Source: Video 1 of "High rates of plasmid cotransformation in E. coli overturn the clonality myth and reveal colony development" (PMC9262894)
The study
The authors transform competent E. coli (DH5α) with mixtures of plasmids that share one antibiotic resistance but encode different fluorescent proteins, and use the colours to follow which bacteria carry which plasmids and how colonies form.

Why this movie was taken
It is the extended time course of a colony forming from a single bacterium carrying three high-expression plasmids, Hi→Teal, Hi→Venus and Hi→Cherry, which make their proteins constitutively. Bacteria from a mixed colony were placed on a small agarose plate, cover-slipped with an air interface, on a stage at 33-35 °C. Confocal microscope, 20x lens, 4x optical zoom. Four panels, unlabelled and assigned from their colours: top left Teal (blue), top right Venus (yellow), bottom left Cherry (red), bottom right overlay. One frame every 20 min, 0 to 420 min (22 frames); focus was adjusted by hand every 20 min. No scale bar.

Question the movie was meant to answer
How does a colony grow from one bacterium carrying three fluorescent plasmids, and how are the three colours distributed among its descendants over time?

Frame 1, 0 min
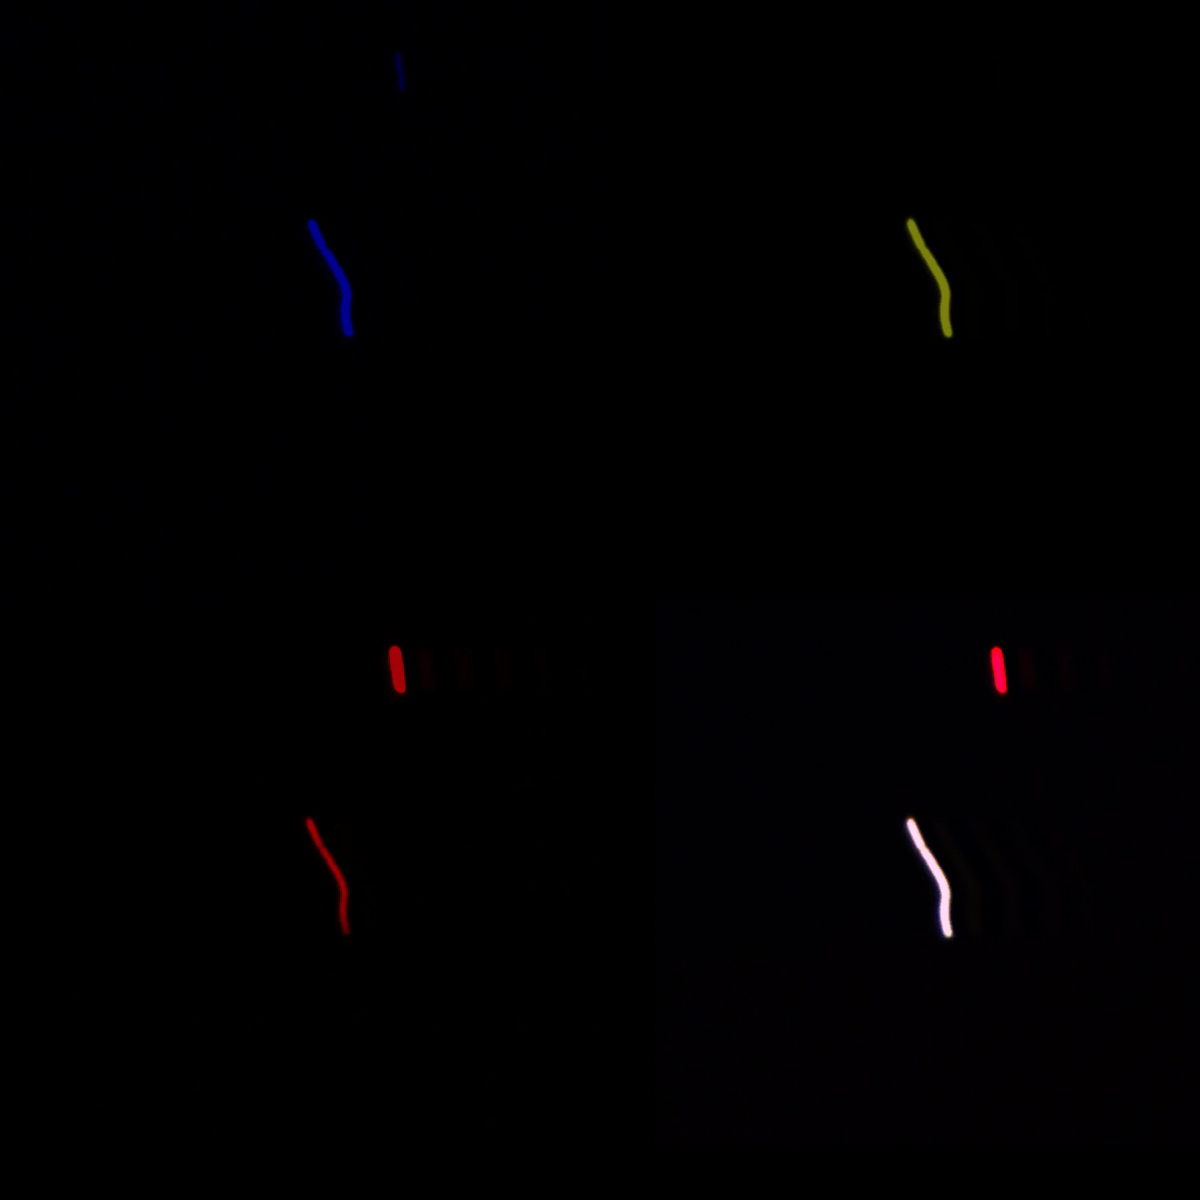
The system is a pair of *E. coli* cells from a mixed-colour colony, starting to grow on agarose. Three plasmids constitutively encode Teal, Venus or Cherry, so each signal reports accumulated protein and, indirectly, the plasmid behind it. The plasmids share a resistance gene, so selection would demand at least one of them but no particular one. If they also share a replication origin, as is likely, copy control cannot tell them apart. Multicopy plasmids without active partitioning are generally replicated and divided among daughters largely at random, so a mixed lineage can drift toward fewer types. Fluorescent proteins are stable and mainly diluted by growth, so colour should lag behind plasmid loss. The movie tests whether descendants stay mixed or sort out.

At this point the founder contains all three proteins along its whole length, with no single-colour segment. It is bent and nearly three times as long as its neighbour, so growth has probably outpaced division; septa are not resolved, so it could also be a chain of unseparated cells. The short neighbour is rich in Cherry, with faint Teal and no detectable Venus. It may already have segregated toward the Cherry plasmid, its Teal being leftover protein, a few remaining plasmids or spectral bleed-through.

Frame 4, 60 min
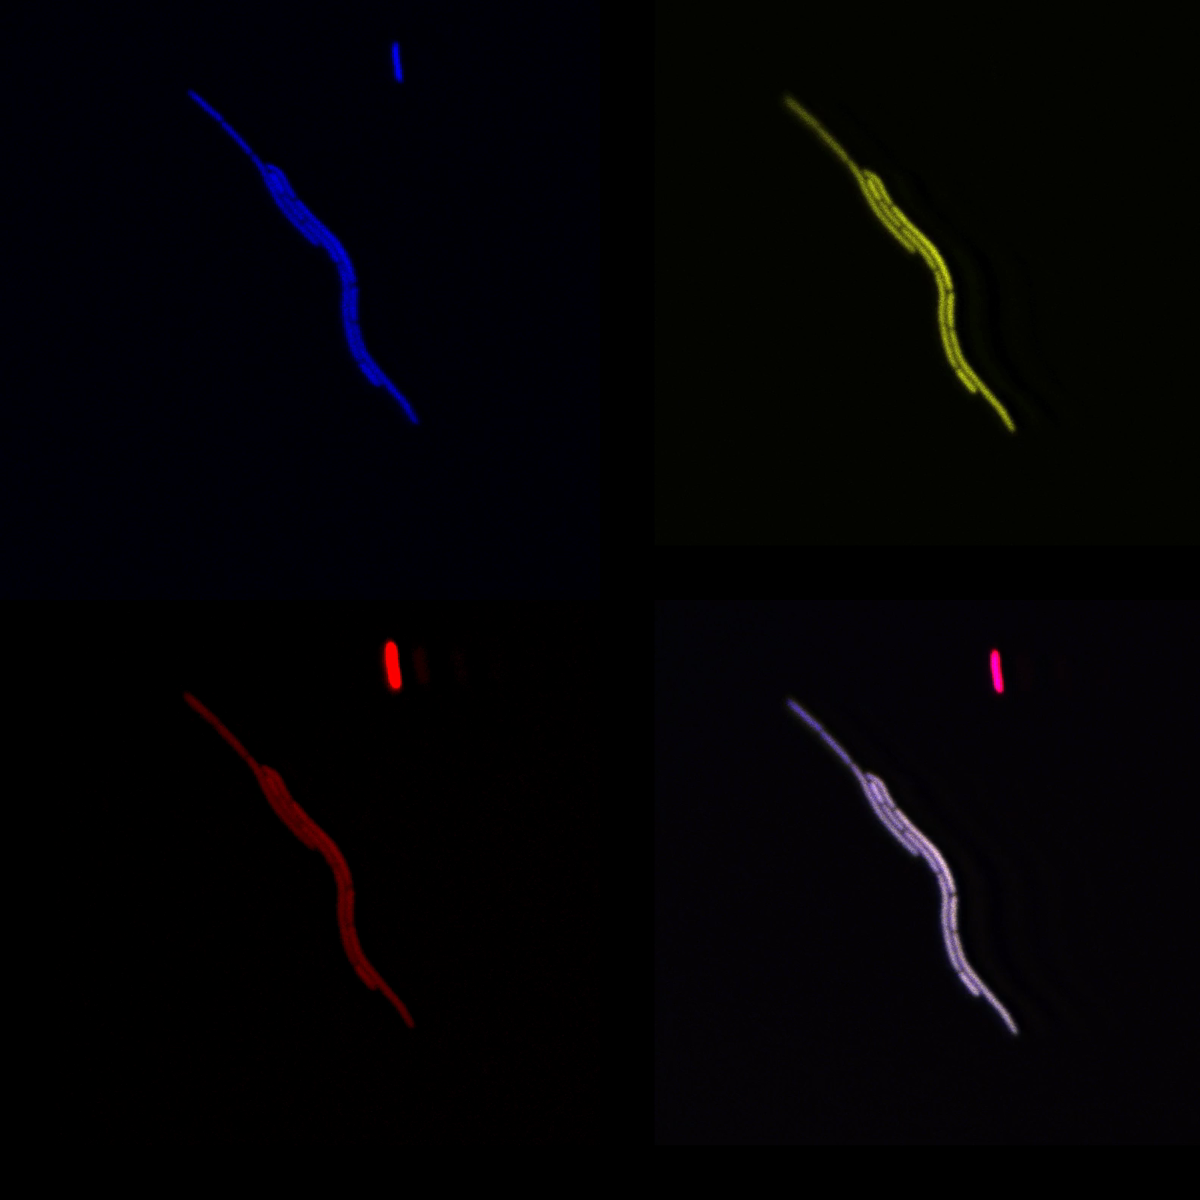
The founder proves capable of division, and its descendants are growing fast as a chain that is folding into a microcolony. By 20 min a daughter lies alongside one end. The visible chain then lengthens about 2.6-fold by 40 min, with dark gaps marking cell boundaries. That exceeds one doubling in 20 min, faster than E. coli is normally thought able to grow, so some length was probably hidden out of the focal plane earlier, or the interval was longer than nominal. Over the last 20 min the span barely changes and growth instead adds parallel rows. Elongating cells pinned under the coverslip probably push sister ends past one another. Summed cell length has risen roughly five- to sixfold, over two doublings.

Every distinguishable descendant still contains all three proteins, so no sorting is visible. Cherry has dimmed in the lineage, probably because dilution outpaces its slow maturation. The outermost cell has weaker Venus, but it is also blurred, so focus may explain this.

The Cherry-rich neighbour has neither grown nor divided, so it may be dormant or dead and is poor evidence for segregation. Its brighter Teal may reflect changed gain, as the Teal background also rose.

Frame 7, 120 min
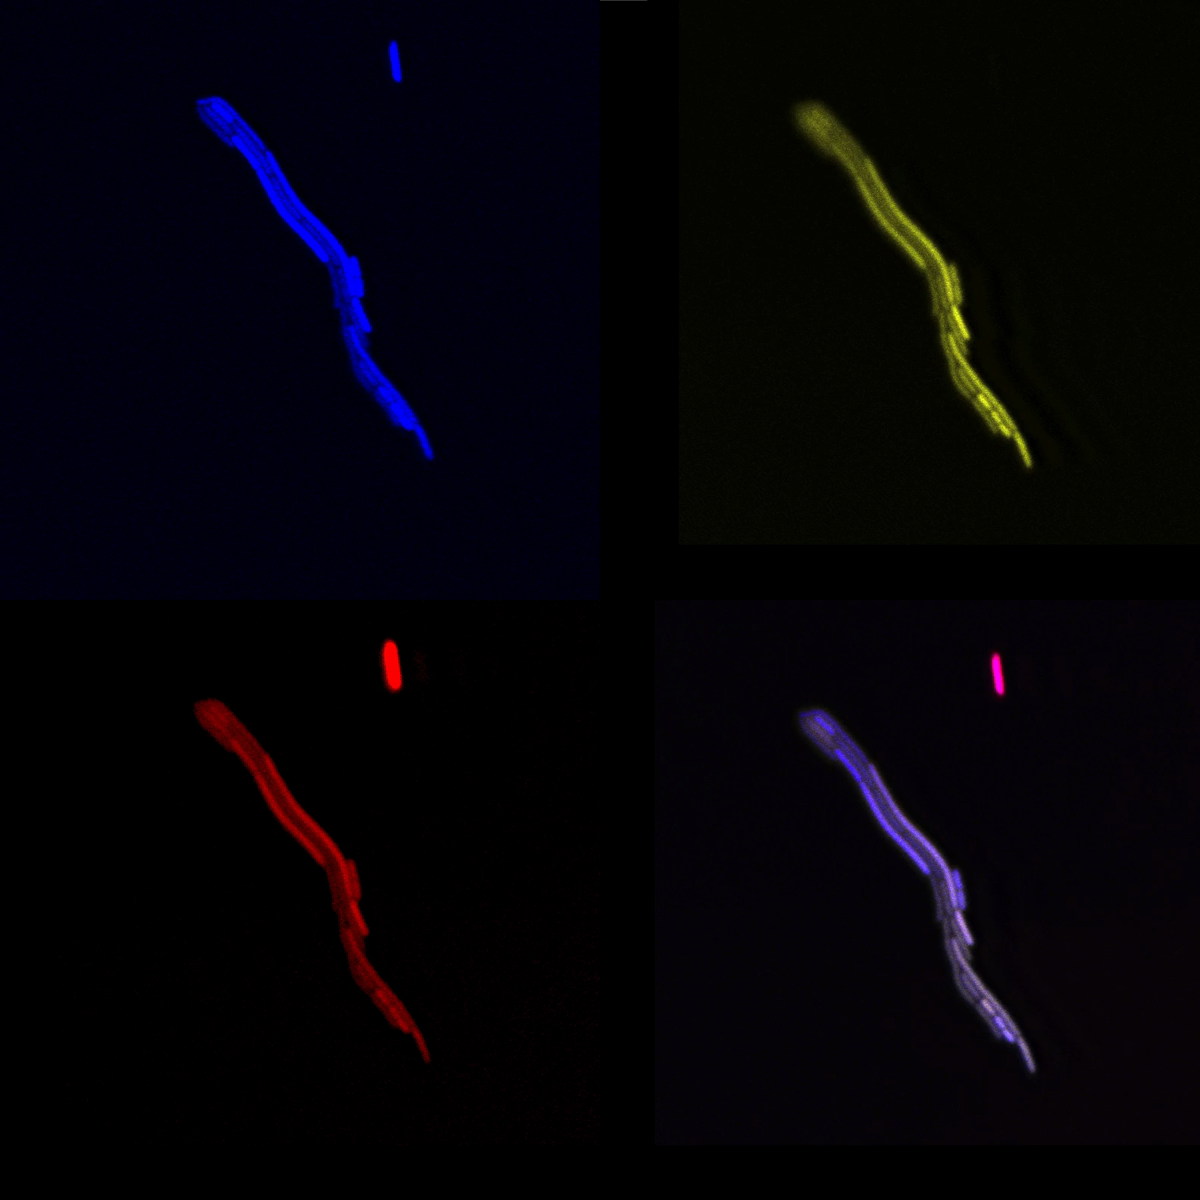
The lineage is widening from a chain into a raft as divisions produce shorter cells that slide alongside their sisters. At the bend, a short cell protrudes sideways by 80 min and more are staggered there by 100 min, probably because end-to-end growth buckles the file at its weakest junctions. The single-file upper end is also replaced by a blunt, multi-row end by 100 min. Row counts suggest total cell length has only about doubled this hour, slower than before, though overlapping or out-of-focus cells could hide growth.

All three proteins remain detectable, but their ratios now differ between relatives. By 120 min, Teal-dominated cells lie beside cells richer in Venus, notably at the bend and along the upper half. Defocus may dim Venus at the upper tip but cannot easily explain contrasts between adjacent cells. Unequal plasmid inheritance is a likely cause; expression noise is another, and no plasmid loss is shown. The general rise in Teal may again be gain.

The Cherry-rich neighbour remains inert.

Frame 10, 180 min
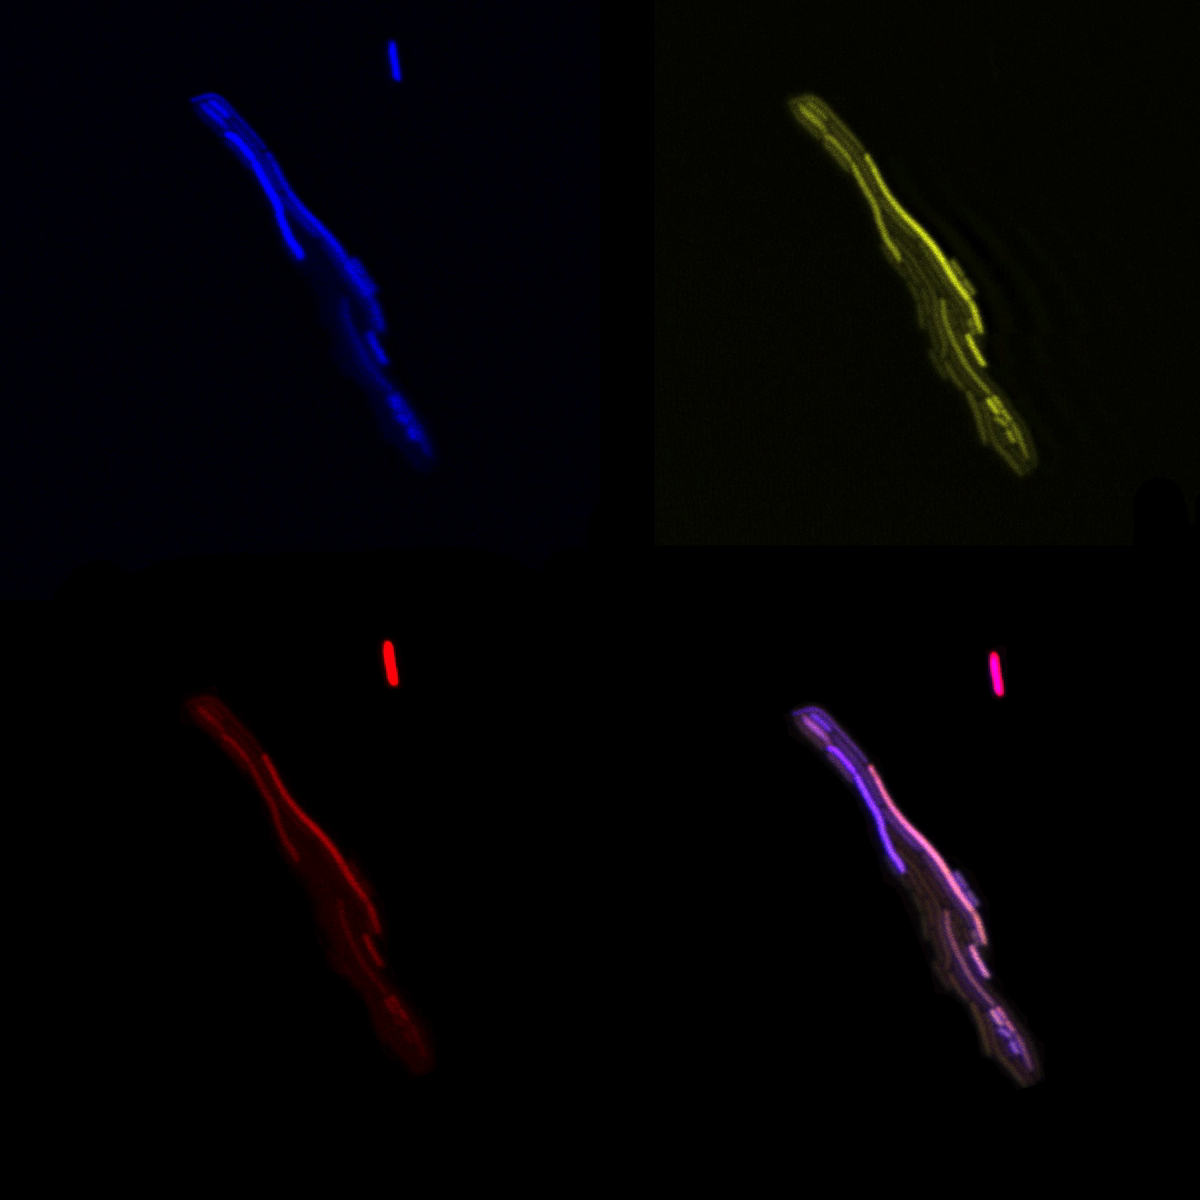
The lineage is dividing into slow- and fast-growing members, and the fast ones are dimming. Its span barely changes, but its footprint grows by almost half as the bend and lower half broaden: faint cells multiply between and beside brighter relatives, turning the single-cell lower tip into a multi-row end. By 180 min, this expansion has probably pried the free end of the Teal-rich file away from its neighbours. That file, the short bright cell below the bend and the staggered cells near the lower tip hardly lengthen, so unequal growth may explain the slowdown noted earlier.

The faint cells show Venus together with some Cherry, while their Teal is low and blurred; the file on the opposite edge remains rich in Venus and Cherry and also contains Teal. Growth dilutes stable proteins, and faster maturation could help Venus persist; lower plasmid load, perhaps relieving expression burden, or Teal plasmid loss are alternatives. Lower Teal gain and blur exaggerate the dimming, but not the contrast between sharply focused neighbours. The Cherry-rich neighbour stays inert.

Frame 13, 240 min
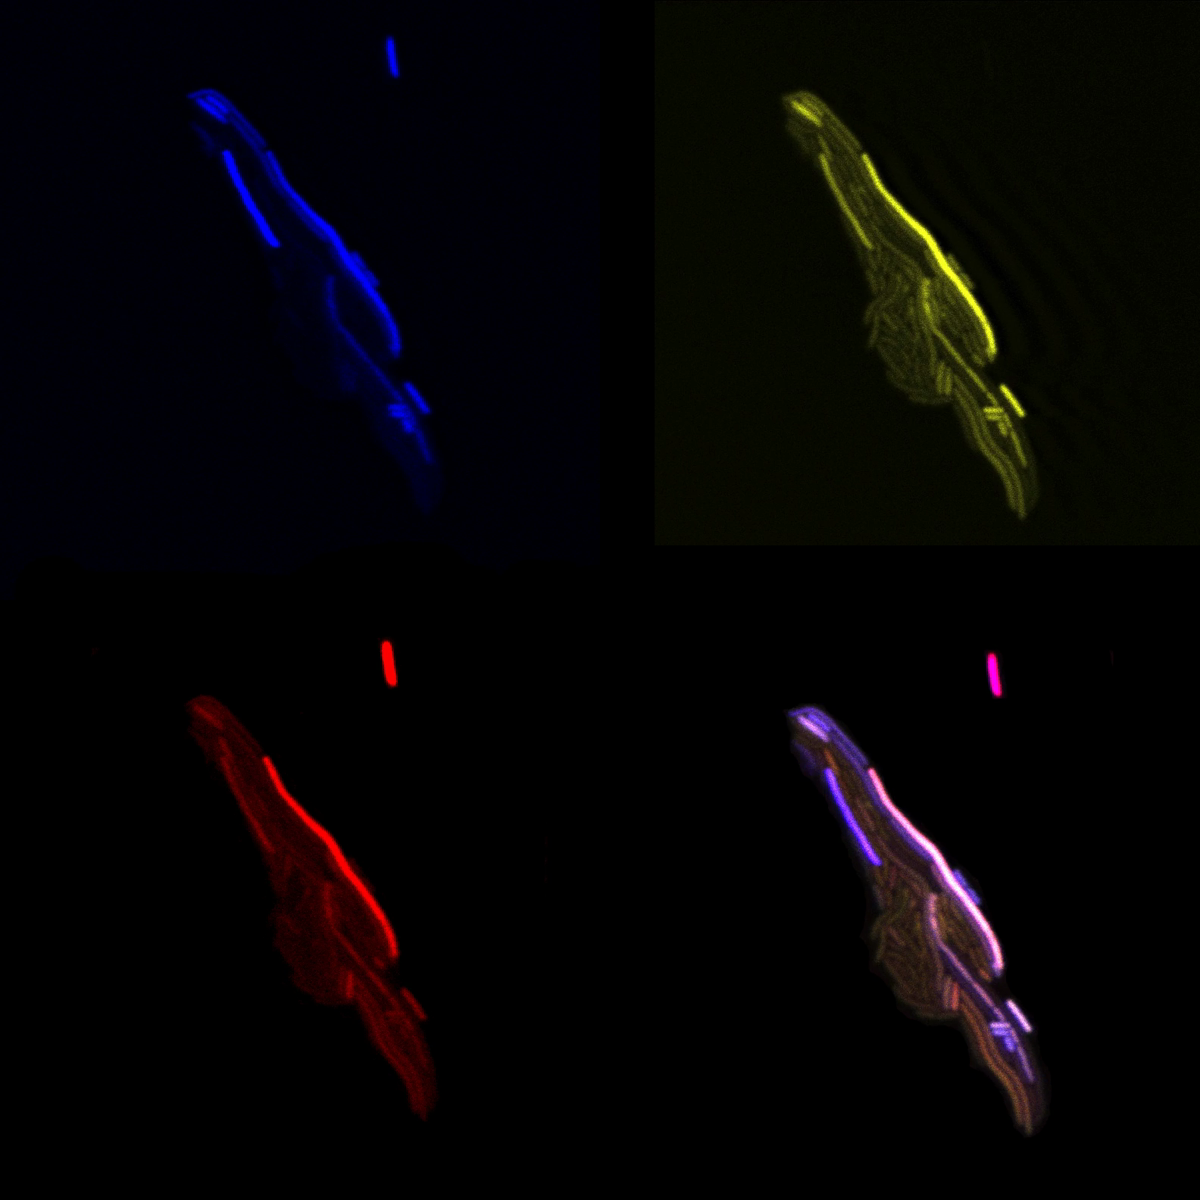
The colony is now being built by its dim, fast-dividing members, while the bright ones are carried along. The footprint rises about 1.8-fold in this hour. Dim cells have filled a bulge beside the bend with short, disordered rods and lengthened the rows at the lower tip. Their expansion bows out the bright edge file, which lengthens only modestly, and displaces the short bright cell below it with little growth. Between 200 and 220 min the Teal-rich file also comes free at its upper end, bends, then straightens by 240 min; its shorter length probably means an upper cell separated.

The dim cells carry Venus and Cherry in varying proportions, plus low Teal: the bulge lies above background in this channel, with a few cells resolvable near its margin. Their Teal looks more reduced than their other proteins, but the bright files are saturated, so the size of that deficit is unknown. Low Teal argues against wholesale loss of its plasmid from the majority; fewer Teal plasmid copies, dilution or weaker expression could all explain it. Lower expression burden may explain the dim cells' faster growth. Brighter Cherry may partly reflect gain, although slow-growing cells would also accumulate protein. The Cherry-rich neighbour remains inert.

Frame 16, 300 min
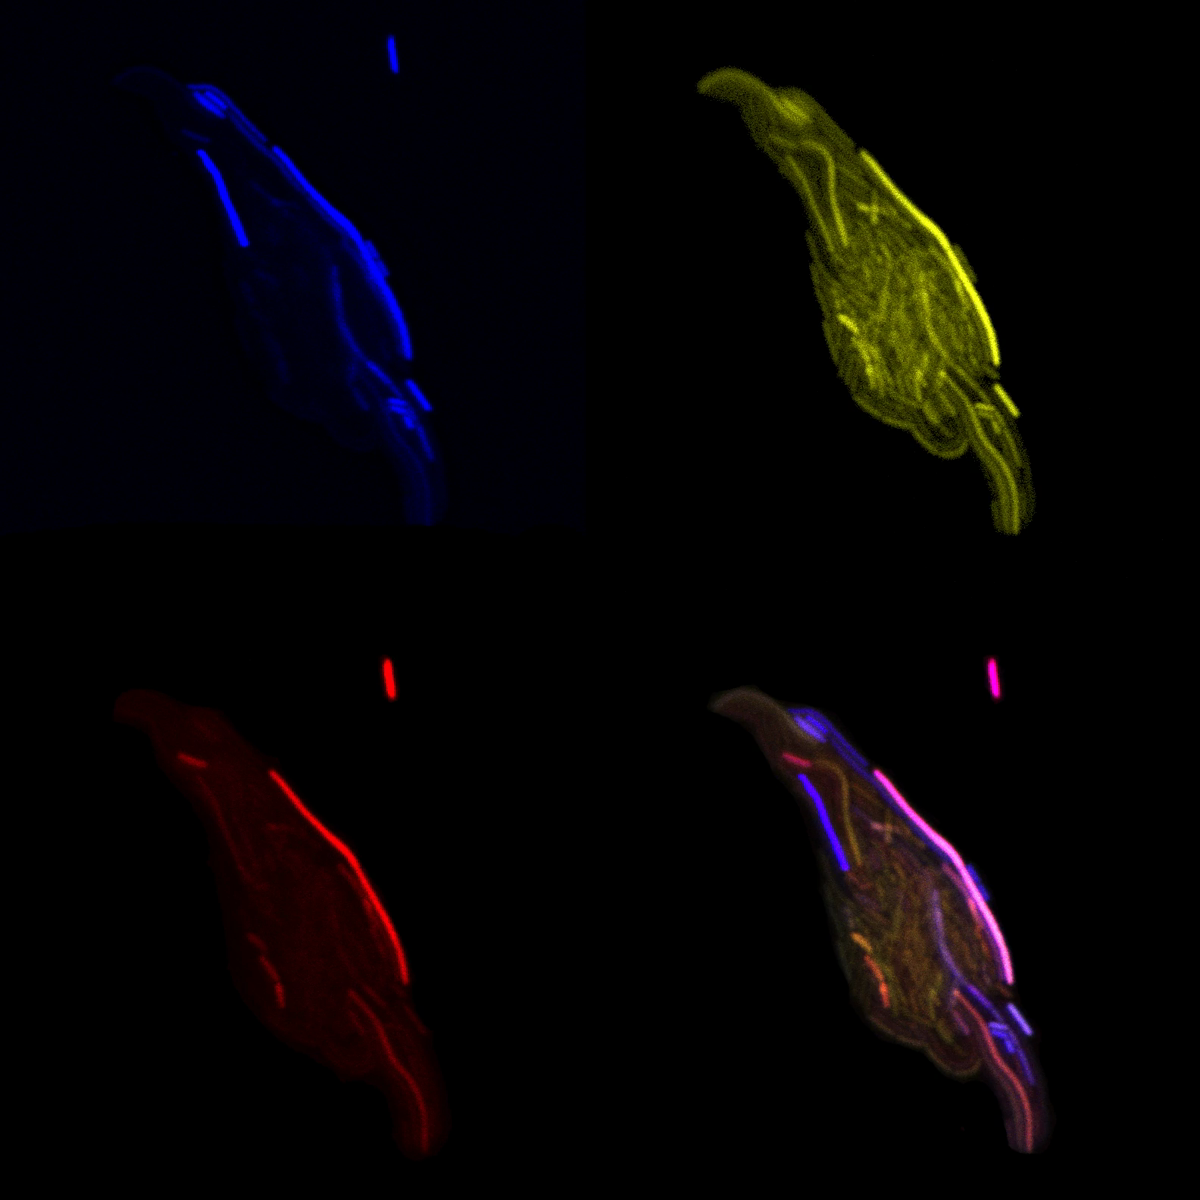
The dim, fast-dividing majority is now setting the colony's shape, and the colony's footprint has grown by at least half. Its bulge has widened along most of the lineage, and growth pressure probably explains the margin cells curling into a loop near its lower end. A dim, blurred lobe, already emerging beside the upper tip at 260 min, pushes out clearly from 280 min. The bright edge file and the short bright cell hardly lengthen. The Teal-rich file is bent by 260 min, shifted outward and straighter again by 300 min, so it is probably being carried passively. Cells crossing one another inside the raft suggest it is beginning to stack into layers.

Most descendants combine Venus with weak Cherry, but a few Venus-bright or Cherry-rich cells stand out among them from 280 min. These may be slow growers retaining protein, cells with unequal plasmid inheritance, or cells newly in focus. Low Teal persists through the bulge and is clearest in single cells along its margin, so these cells have not generally lost the Teal plasmid's product. The Cherry-rich neighbour remains inert.

